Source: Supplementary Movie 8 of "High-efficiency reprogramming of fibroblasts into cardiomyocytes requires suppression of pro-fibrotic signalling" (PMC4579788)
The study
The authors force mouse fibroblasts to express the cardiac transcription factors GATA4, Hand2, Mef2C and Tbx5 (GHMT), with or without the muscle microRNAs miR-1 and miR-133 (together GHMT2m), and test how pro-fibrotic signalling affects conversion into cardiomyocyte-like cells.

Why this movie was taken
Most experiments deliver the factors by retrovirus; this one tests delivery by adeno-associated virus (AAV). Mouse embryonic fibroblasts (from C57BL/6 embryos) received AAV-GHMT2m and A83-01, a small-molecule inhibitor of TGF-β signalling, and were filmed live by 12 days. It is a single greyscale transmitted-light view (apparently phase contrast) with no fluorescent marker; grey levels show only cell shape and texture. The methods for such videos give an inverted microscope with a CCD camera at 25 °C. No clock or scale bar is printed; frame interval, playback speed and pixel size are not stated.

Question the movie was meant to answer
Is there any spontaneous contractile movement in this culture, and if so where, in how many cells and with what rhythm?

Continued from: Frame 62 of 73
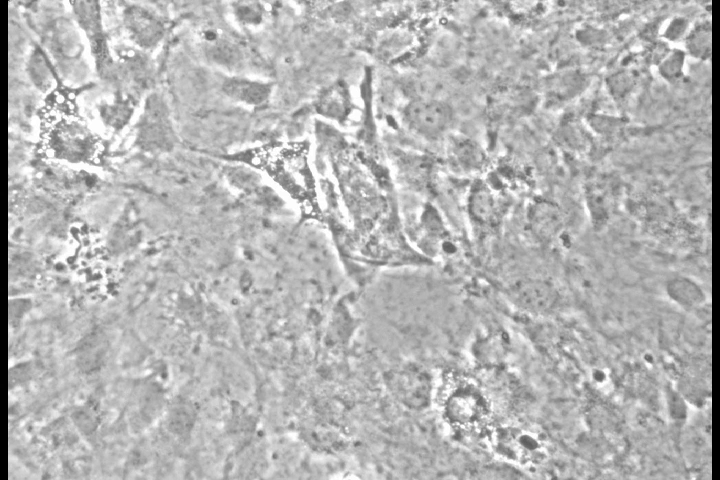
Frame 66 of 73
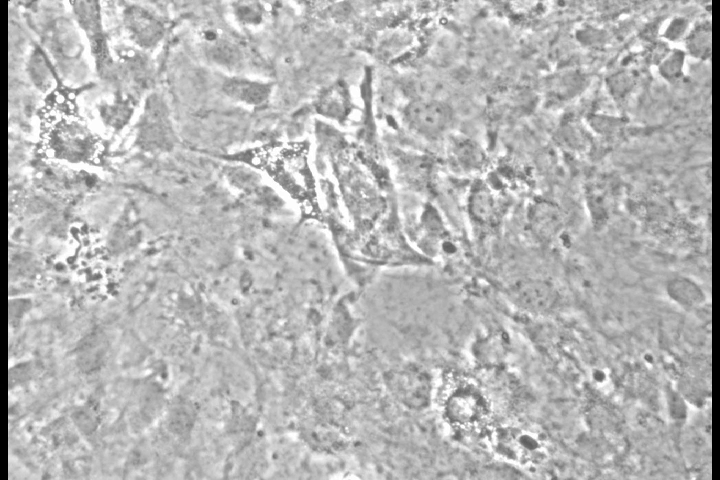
The angular cell returns to its usual order of contraction. The process side is tightest at frame 63 and lets go by 65, while the half beside the taut lower edge shortens from frame 64 to a peak at 66. The nucleus is pulled toward the edge as far as in the earlier strong beats, and the edge is drawn inward.

The recovery of both direction and strength suggests that the reversed beat left no lasting damage: stores and myofibrils had refilled or reset within about eleven frames. A cell that repeatedly starts, spreads and ends its own contraction has linked an internal trigger to force-producing filaments and to adhesions. In reprogrammed fibroblasts, spontaneous contraction needs both organised contractile structures and calcium handling (PMC6800441). Neither is imaged here, so the degree of cardiac maturity remains unknown.

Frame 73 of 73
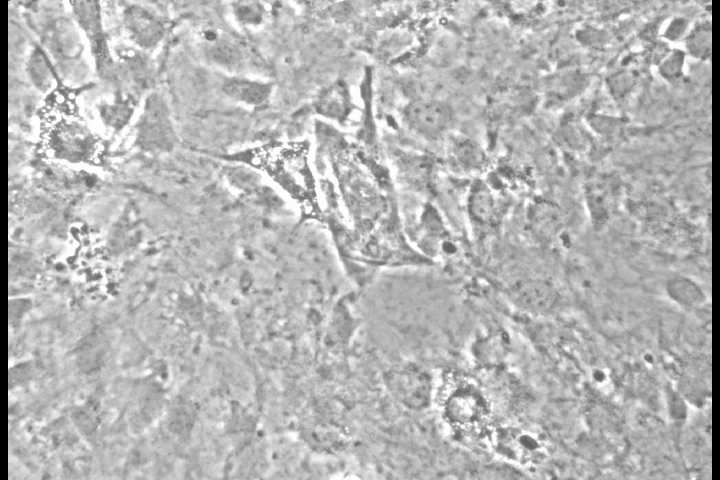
The angular cell relaxes from this beat, rests, and is starting the next as the movie ends. The half beside the taut lower edge lengthens over frames 67–69, the cell is quiet until about frame 71, and by 72–73 the process base is again moving toward the nucleus. The lower tip and outline hardly shift.

My answer is that one cell in this field beats spontaneously. Its shortening usually starts on the process side of the nucleus and spreads into the lower half, with one early beat in the reverse order, and repeats about every nine to ten frames with some irregularity. The time per frame is unknown, so no rate in beats per minute can be given. No other cell shows its own rhythm. Beating shows that trigger, contractile filaments and anchorage work together in this cell, but does not by itself measure how fully it has become cardiac.

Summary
In this culture, AAV-delivered GHMT2m should push embryonic fibroblasts towards a cardiac gene programme while A83-01 blocks TGF-β receptor signalling. At about day 12 most cells are flat, fibroblast-like and still. One thicker, angular cell with a long process and a taut lower edge beats repeatedly on its own.

Each beat is small: the active part of the cell shortens by about 1–2%, and the nucleus shifts by less than 1% of the cell's length, while adhesions hold the outline almost fixed. Shortening usually starts on the process side of the nucleus (frames 8, 17, 26–27, 37, 47–48 and 63), then passes to the half beside the lower edge (about frames 10, 20, 30, 42–43, 50 and 66). The first frames show the end of an earlier beat and the last frames the start of another. At frames 54–59 one early beat runs in reverse, from the lower edge to the process. Activation that spreads through the cell, probably as a calcium wave, explains the sequence best, but calcium is not imaged.

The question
Yes, there is spontaneous contractile movement, in one cell: the angular cell beside the droplet-filled triangular cell. The same organelles come together and apart in every cycle, whereas the droplets next door and the cells elsewhere do not. A flat cell below its lower corner shifts just detectably in time with it and is probably being tugged. Seven full contraction sequences occur, plus a beat ending at the start and one beginning at the end. The mean interval is about nine to ten frames. It is fairly regular until frame 37, then in the lower half it ranges from about five to twelve frames. With no clock, this cannot be converted to seconds or beats per minute. In the study's retroviral day-12 movie of GHMT2m with A83-01, movement covers much more of the field, but two single fields cannot compare efficiency.

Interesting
First, contraction travels within a single cell, taking from about two to five frames to cross it. This argues against one uniform twitch; I am fairly confident of the sequence but less so of its cause. Calcium and voltage imaging of the same cell would distinguish a calcium wave from uneven force production after a uniform electrical signal. Blocking store release should abolish a calcium wave.

Second, the early beat starts near the lower edge, pulls the nucleus less and runs into the process before the usual order returns. A second spontaneous release site is likely, with incompletely recovered stores explaining the weak pull. It happens once, so a longer recording is needed to test whether reversals follow short intervals.

Third, this cell works alone, and its force is mostly contained by its adhesions. Its isolation could reflect uneven delivery of the factors or arrested conversion of its neighbours. Staining the filmed cell and its neighbours for the factors, sarcomeric α-actinin and connexin 43 would separate these, and traction force imaging would measure the beat. Whether it is cardiac or a more general muscle-like state also remains open without markers.

